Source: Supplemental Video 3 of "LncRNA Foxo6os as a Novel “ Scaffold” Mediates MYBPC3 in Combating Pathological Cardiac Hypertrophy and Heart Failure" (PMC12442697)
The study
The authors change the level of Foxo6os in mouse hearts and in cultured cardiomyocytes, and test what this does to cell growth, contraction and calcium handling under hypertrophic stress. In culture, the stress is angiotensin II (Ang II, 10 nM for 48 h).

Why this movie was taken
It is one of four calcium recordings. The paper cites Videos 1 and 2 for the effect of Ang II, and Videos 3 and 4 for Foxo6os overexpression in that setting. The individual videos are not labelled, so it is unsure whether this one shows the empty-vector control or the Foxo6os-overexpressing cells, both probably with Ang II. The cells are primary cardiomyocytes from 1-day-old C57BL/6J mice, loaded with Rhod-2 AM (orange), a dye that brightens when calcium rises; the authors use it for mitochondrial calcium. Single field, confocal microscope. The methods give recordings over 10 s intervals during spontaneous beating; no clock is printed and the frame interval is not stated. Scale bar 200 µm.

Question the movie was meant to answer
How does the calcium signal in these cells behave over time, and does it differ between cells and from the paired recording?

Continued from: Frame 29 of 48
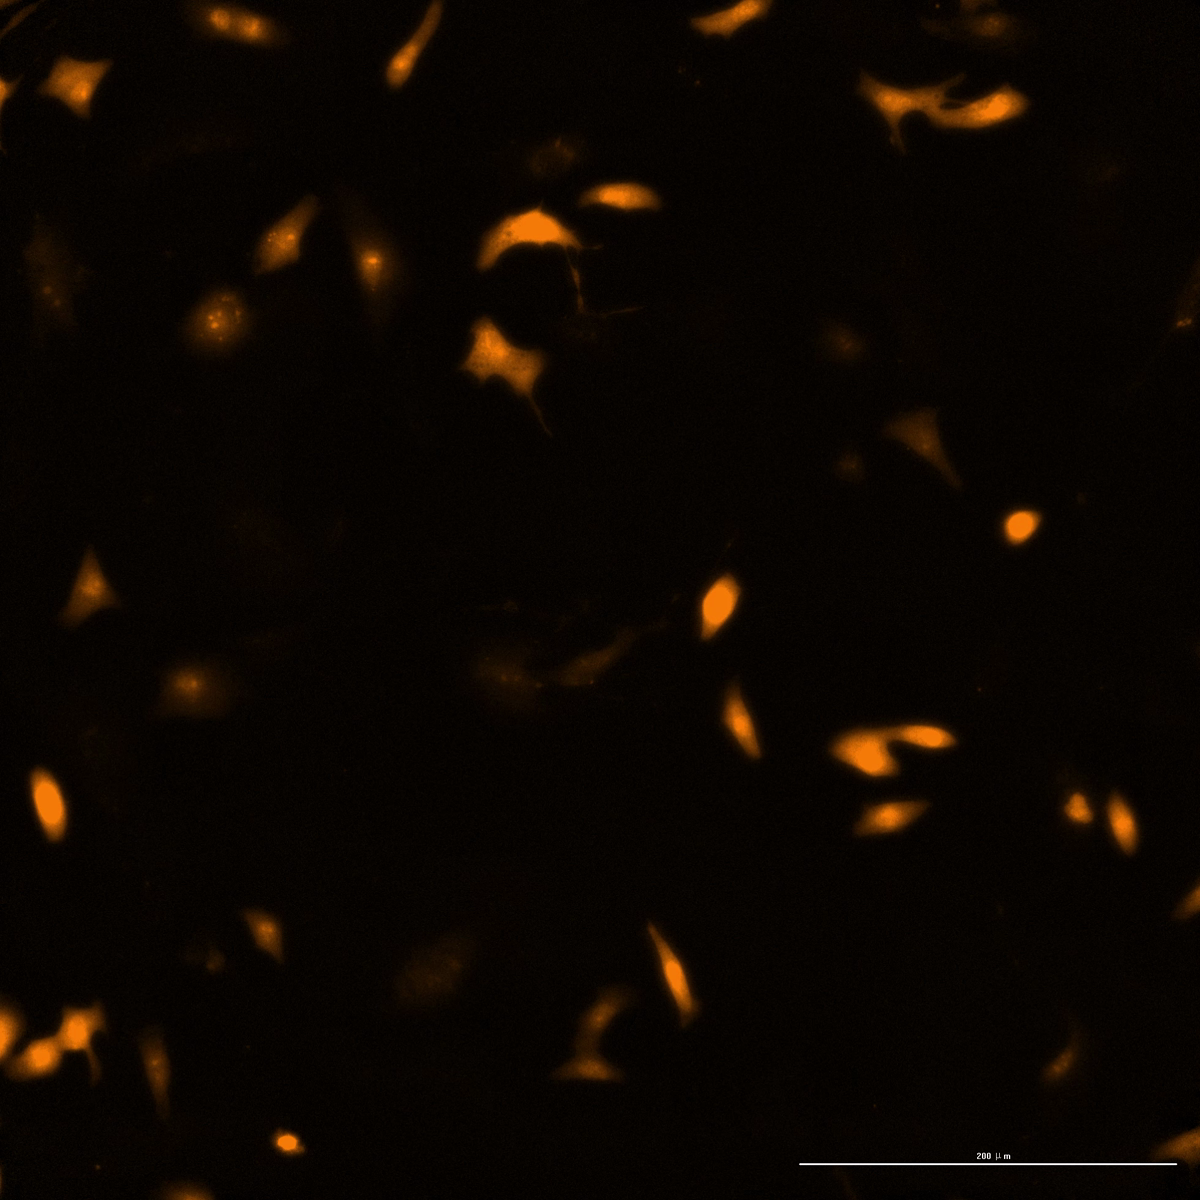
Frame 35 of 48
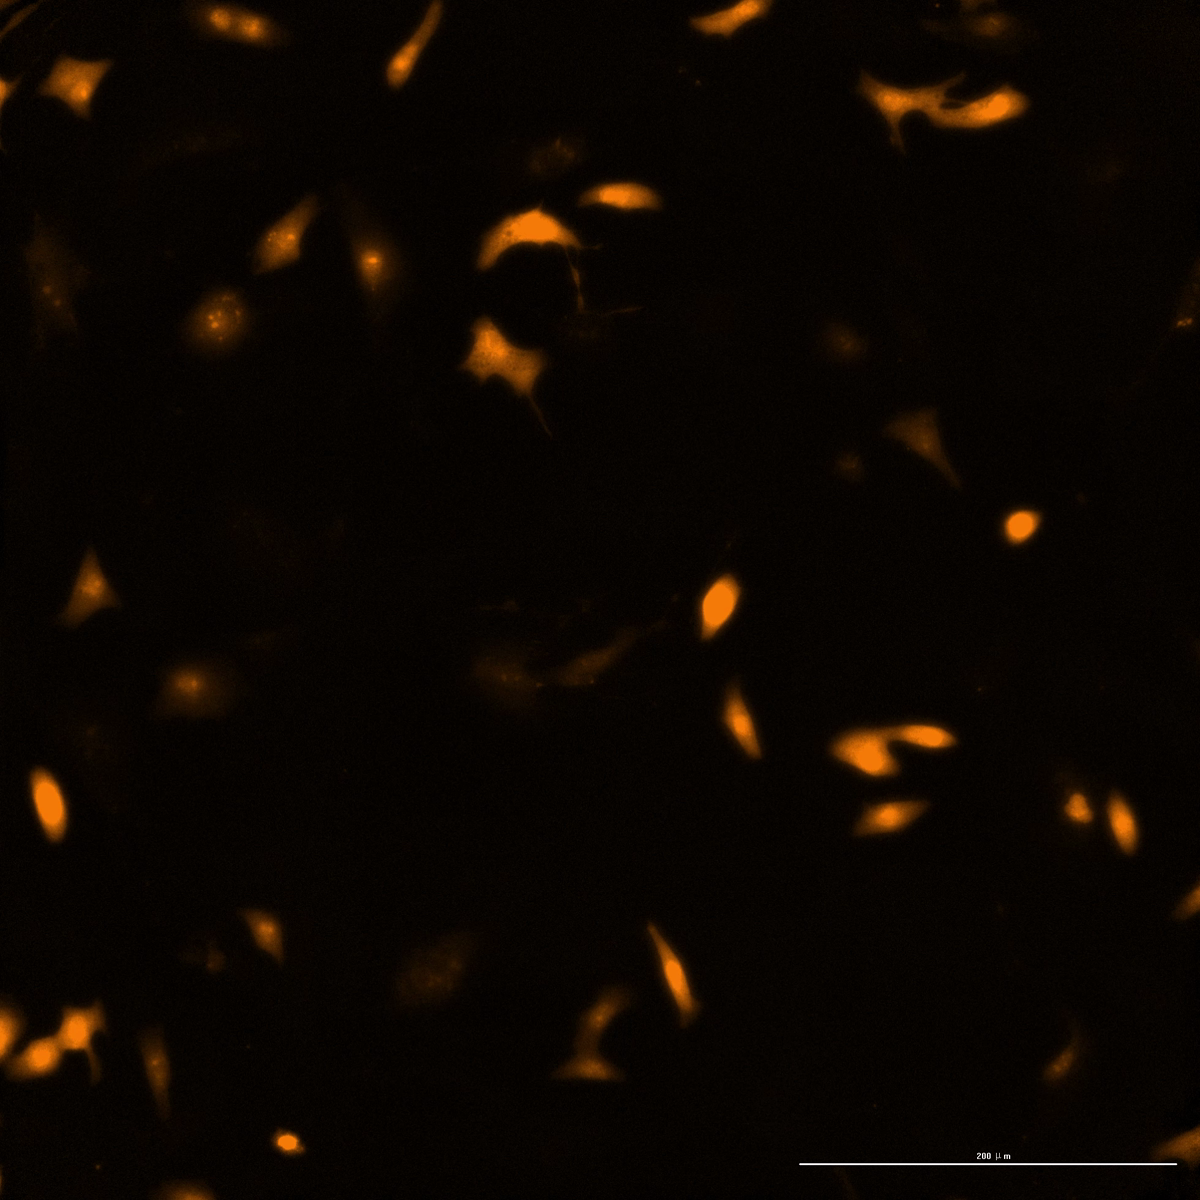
No cell makes an abrupt calcium release between frames 29 and 35, so what remains is slow drift in both directions. The touching pair near the upper right and a cell at the top edge keep brightening by about a tenth, and the thin right-edge cell levels off after its ramp. The crescent-shaped cell and the star-like cell below it fade slightly. Each cell is probably settling its own balance of entry, leak and removal. Regular beating is not evident, unless transients fall between frames or are too small to see.

Recovery has nearly stalled in the cells that stepped earlier. The group of three, the pair right of centre and the isolated round cell all keep a raised Rhod-2 signal with little further decline. For the group of three that is about 5 s if the 48 frames span 10 s, which looks more like a step to a sustained level than a beat transient. Continued calcium entry or leak that offsets SERCA and exchanger removal could hold it there, as could mitochondrial retention. Because many cells rise while a few fade, bleaching does not dominate the field, but it could contribute to the fading ones. Without the paired recording, none of this can be assigned to Ang II or Foxo6os.

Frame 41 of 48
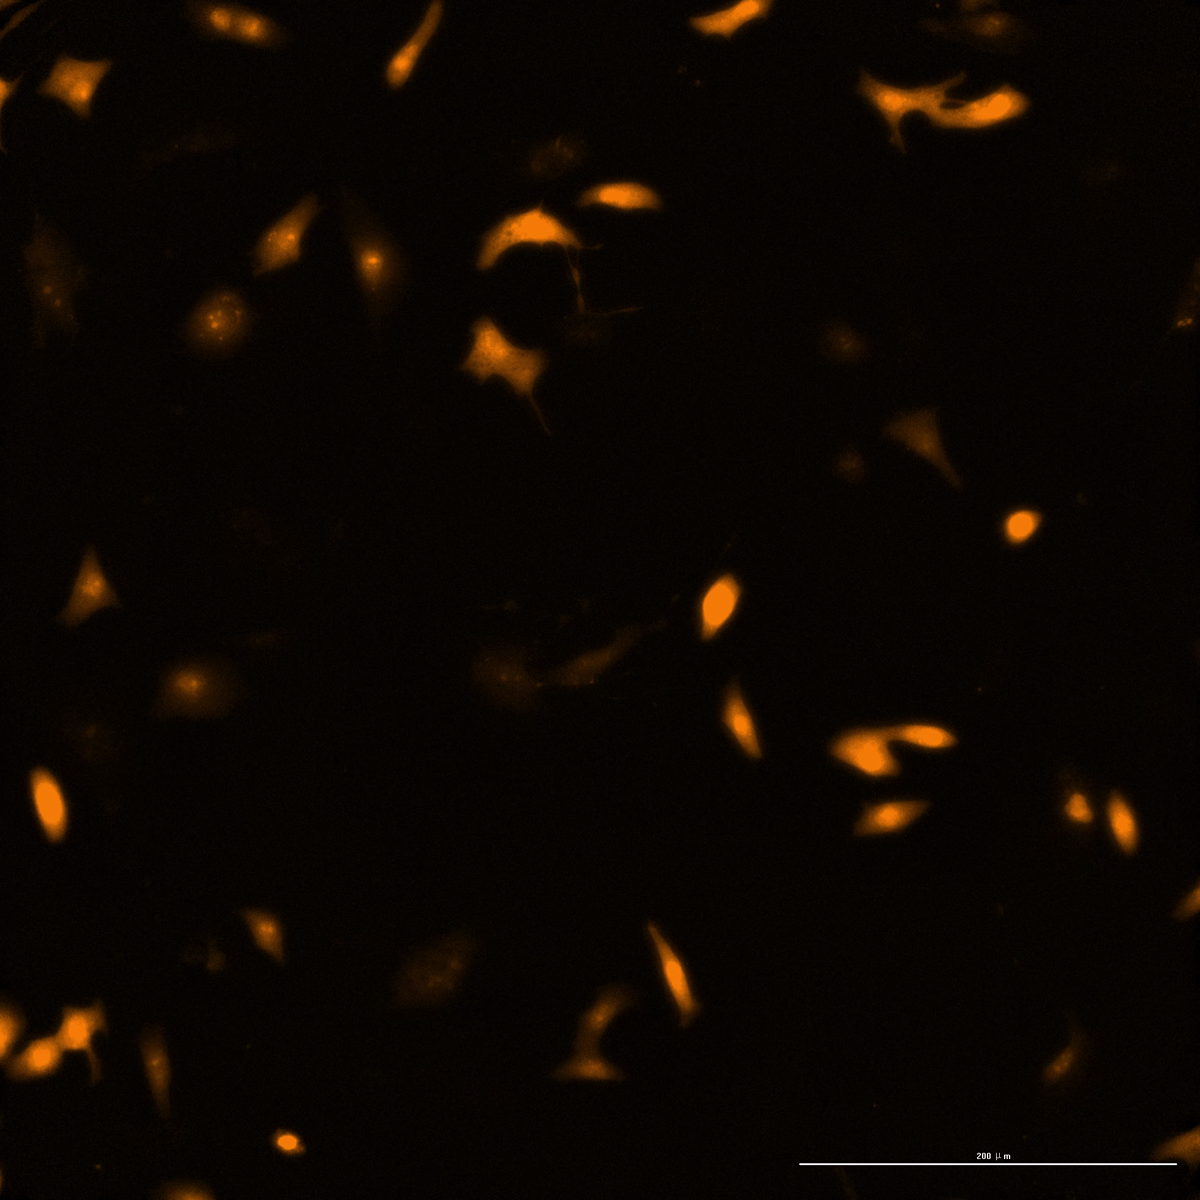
A late calcium rise appears near the upper edge. A cell at the top edge brightens by about a sixth over frames 37–38, and the touching pair near the upper right speeds up its slow climb over frames 36–38; all three then level off. The two touching cells accelerate together, which again fits gap-junction coupling, whereas the top-edge cell has no visible contact with them. The rise takes two or three frames and sits on top of a long slow climb, so it looks more like a shift to a higher level than a beat.

The group of three, the pair right of centre and the isolated round cell hold their raised Rhod-2 signal with almost no further fall. For the group of three, that is about 6 s if the 48 frames cover 10 s. Calcium entry or leak balanced by removal could set this level, as could mitochondrial retention or saturated dye. Repeated beats hidden between samples look unlikely in these cells, because they should be caught at different phases and make cells flicker, unless they are very brief or small.

The cells also keep their outlines, so no contraction is evident. The lasting steps therefore look more like occasional, prolonged calcium elevations than a rhythm, but their cause, and any effect of Foxo6os, remain open.

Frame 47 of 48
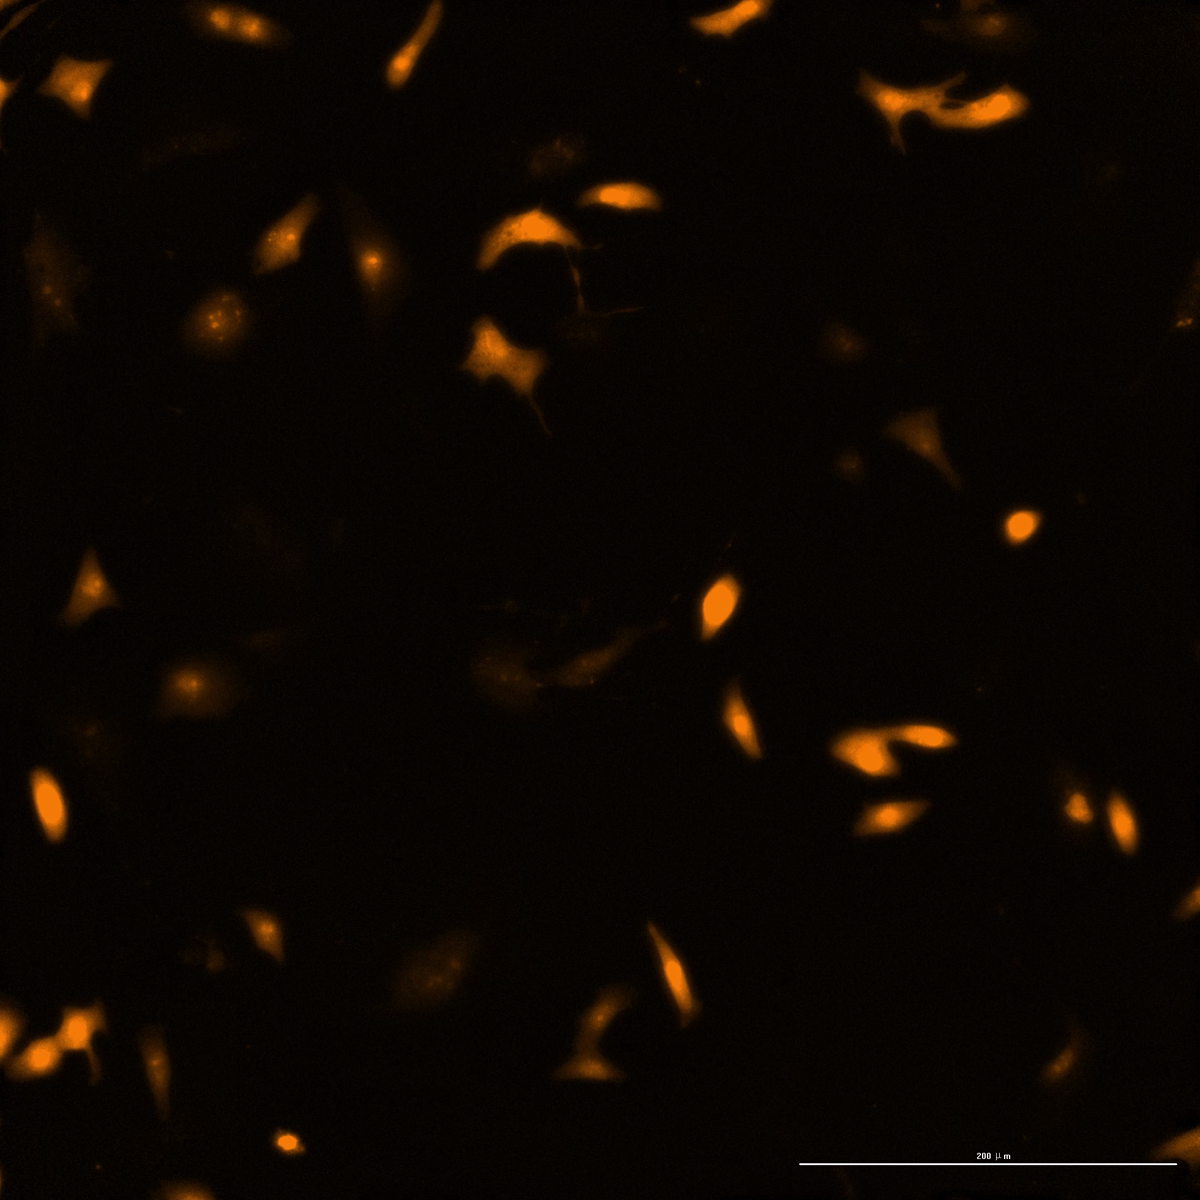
The cells drift toward stable levels, with no clear new calcium release between frames 41 and 47. The top-edge cell and the touching pair near the upper right, which rose over frames 36–38, hold or slip back only slightly. The crescent-shaped cell and the star-like cell below it go on dimming by about 5%, while a few others still creep up.

The group of three, the pair right of centre and the isolated round cell all remain raised, with outlines unchanged. This weakens the reading of those steps as ordinary action-potential transients, because a beat should end in relaxation and a return toward baseline, as the brief transients of the slender cell and the edge cells did earlier. Release through IP3 receptors followed by sustained calcium entry is another possibility: Ang II is known to engage IP3 signalling through Gq, and store-operated entry through Orai1 channels has been described in neonatal mouse heart cells and linked to Ang II (PMC7290784). Nothing here tests either.

Overall, this field shows scattered rises, a few brief early transients and many slow drifts, with incomplete recovery in the cells that stepped. Whether Foxo6os changes that needs condition labels and the paired recording.

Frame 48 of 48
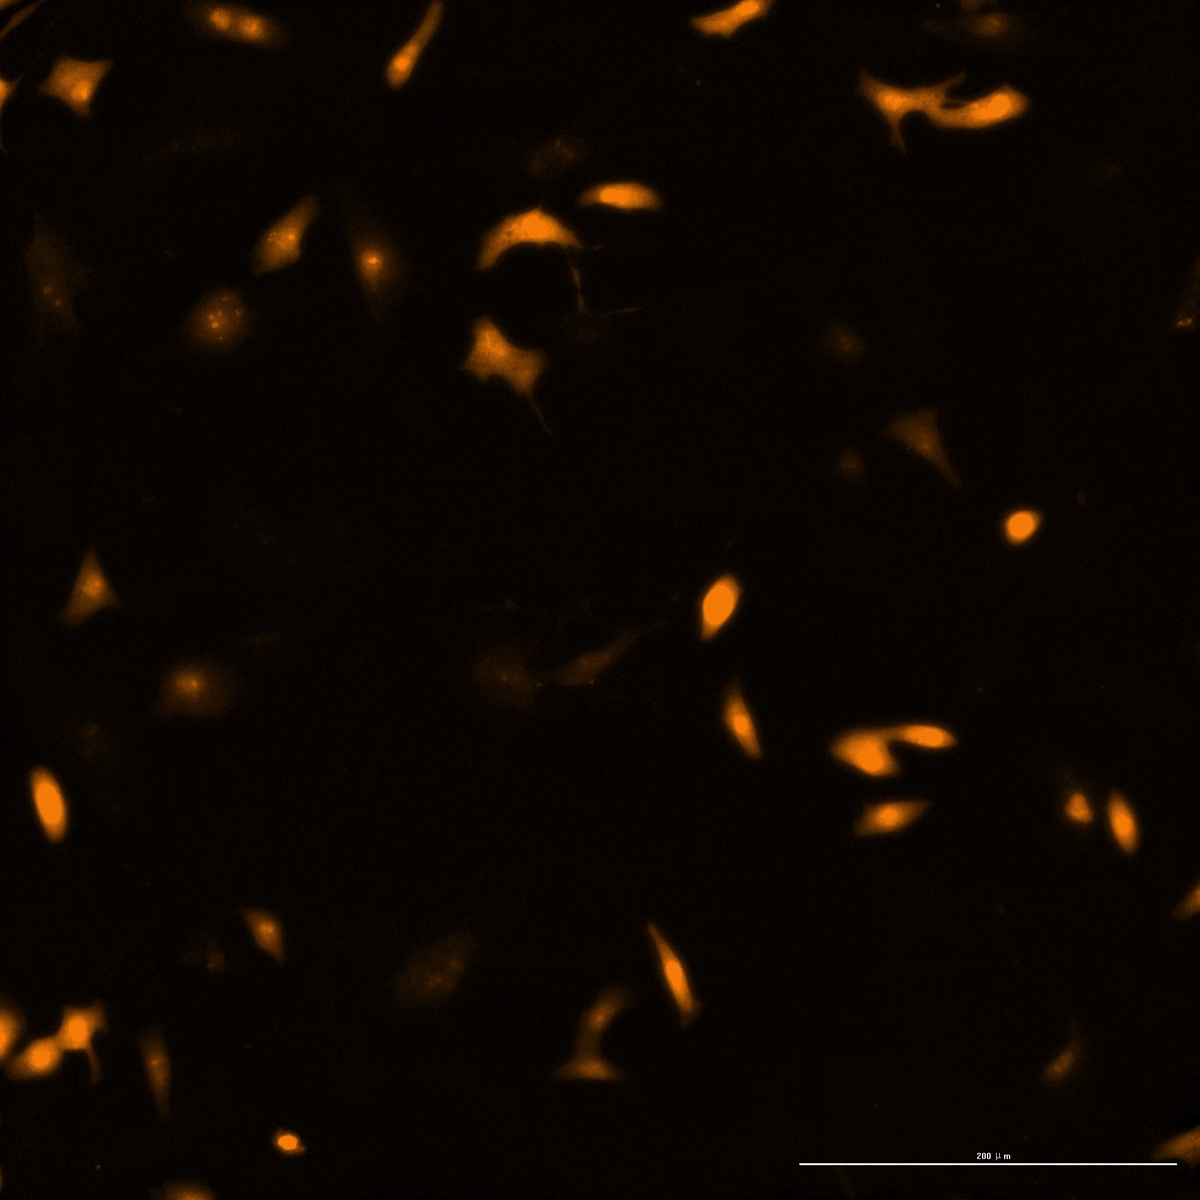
The cells did not visibly change between the last two frames: none starts a new calcium release, and differences in Rhod-2 signal are no larger than frame-to-frame noise. The group of three, the pair right of centre and the isolated round cell are still raised as the recording ends. Their full recovery time is therefore unknown, and the movie gives only a minimum for how long each elevation lasts.

The cells clearly differ from one another. A few step up at separate times, touching cells sometimes together; a few give brief transients early on; and most end brighter than they began, many through a slow climb rather than a step, while a few fade. Lasting steps and climbs probably reflect a shift in the balance between calcium entry or release and removal, with mitochondrial uptake a possible contributor, though slow dye or focus changes could add to the climb. Because the dye signal is mostly diffuse, this field alone cannot show that mitochondria are overloaded, nor whether Foxo6os protects them.

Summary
Each newborn heart muscle cell balances calcium entry and sarcoplasmic reticulum release against removal by SERCA, the sodium-calcium exchanger and mitochondrial uptake. Here that balance shifts in separate cells or small groups, with no field-wide rhythm. Early on, a few cells give brief, repeated transients: a slender cell near the lower left (frames 3, 16, weakly 27), a right-edge cell (4, 8) and two adjacent cells at the upper right edge, which pulse together about every four frames before fading into noise after about frame 18. Others step up and stay high: a slender spindle cell (6), its neighbour (8), a touching group of three and a distant lone cell (11), a touching pair (13–15), a star-shaped cell (17), and a round cell with a distant compact spindle (23). Smaller rises follow at 28 and 36–38. About 29 of 41 measured cells end more than 20% brighter, many by slow climbing. No contraction is evident.

If the recording lasts 10 s, the group of three stays raised for nearly 8 s. A four-frame pulse would then last about 0.8 s, a plausible beat, which favours this reading over one frame every 10 s without proving it. A few images are probably missing around frames 10–13. Rhod-2 looks mostly diffuse; in rat heart cells, unreduced Rhod-2 AM served as a cytosolic reporter and the reduced form was used for mitochondria (PMC8818789), so cytosolic dye probably contributes.

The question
The movie answers this partly. The cells differ clearly: brief transients in a few, lasting steps in others, slow climbs in most and dimming in a few.

The other three recordings show the same mixture. Two or more brief transients within the first 20 frames occur in 6 of 41 cells here, 12 of 59 in Video 4, 36 of 72 in Video 1 and 18 of 61 in Video 2. So this field and its likely pair are both less rhythmic than Video 1, and differ only modestly from each other. These are single fields with no condition labels, so no effect of Foxo6os can be read from them. They also cannot separate mitochondrial from cytosolic calcium.

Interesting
1. Repeated transients fade in all four recordings: after frame 20, cells with two or more drop to 0 here, 3 in Video 4, 12 in Video 1 and 1 in Video 2, while most cells brighten. A shared cause such as illumination stress, or a change in image noise around frame 19, is more likely than any treatment. I am fairly sure of the trend, not the cause. Lower light, longer baselines and a calcium-insensitive dye would test it.

2. Touching cells rise together at frames 11 and 13, which fits gap-junction coupling. But unattached cells also coincide: a lone cell far from the three at 11, and the round cell with a distant spindle at 23. Chance, paracrine signals or hidden contacts are open; confidence in coupling is moderate. Faster imaging with a gap-junction blocker, a purinergic blocker and dye-transfer tests would separate these.

3. In one cell of the group of three, the bright centre gains about a third more signal from frame 11 to 48, while the surrounding cytoplasm is nearly level after frame 14. The nucleus could be retaining calcium, perhaps through IP3 receptors near the nuclear envelope, or dye may be accumulating, or focus drifting. Confidence is low. A nuclear stain, a nucleus-targeted calcium sensor and an IP3 receptor blocker would tell.

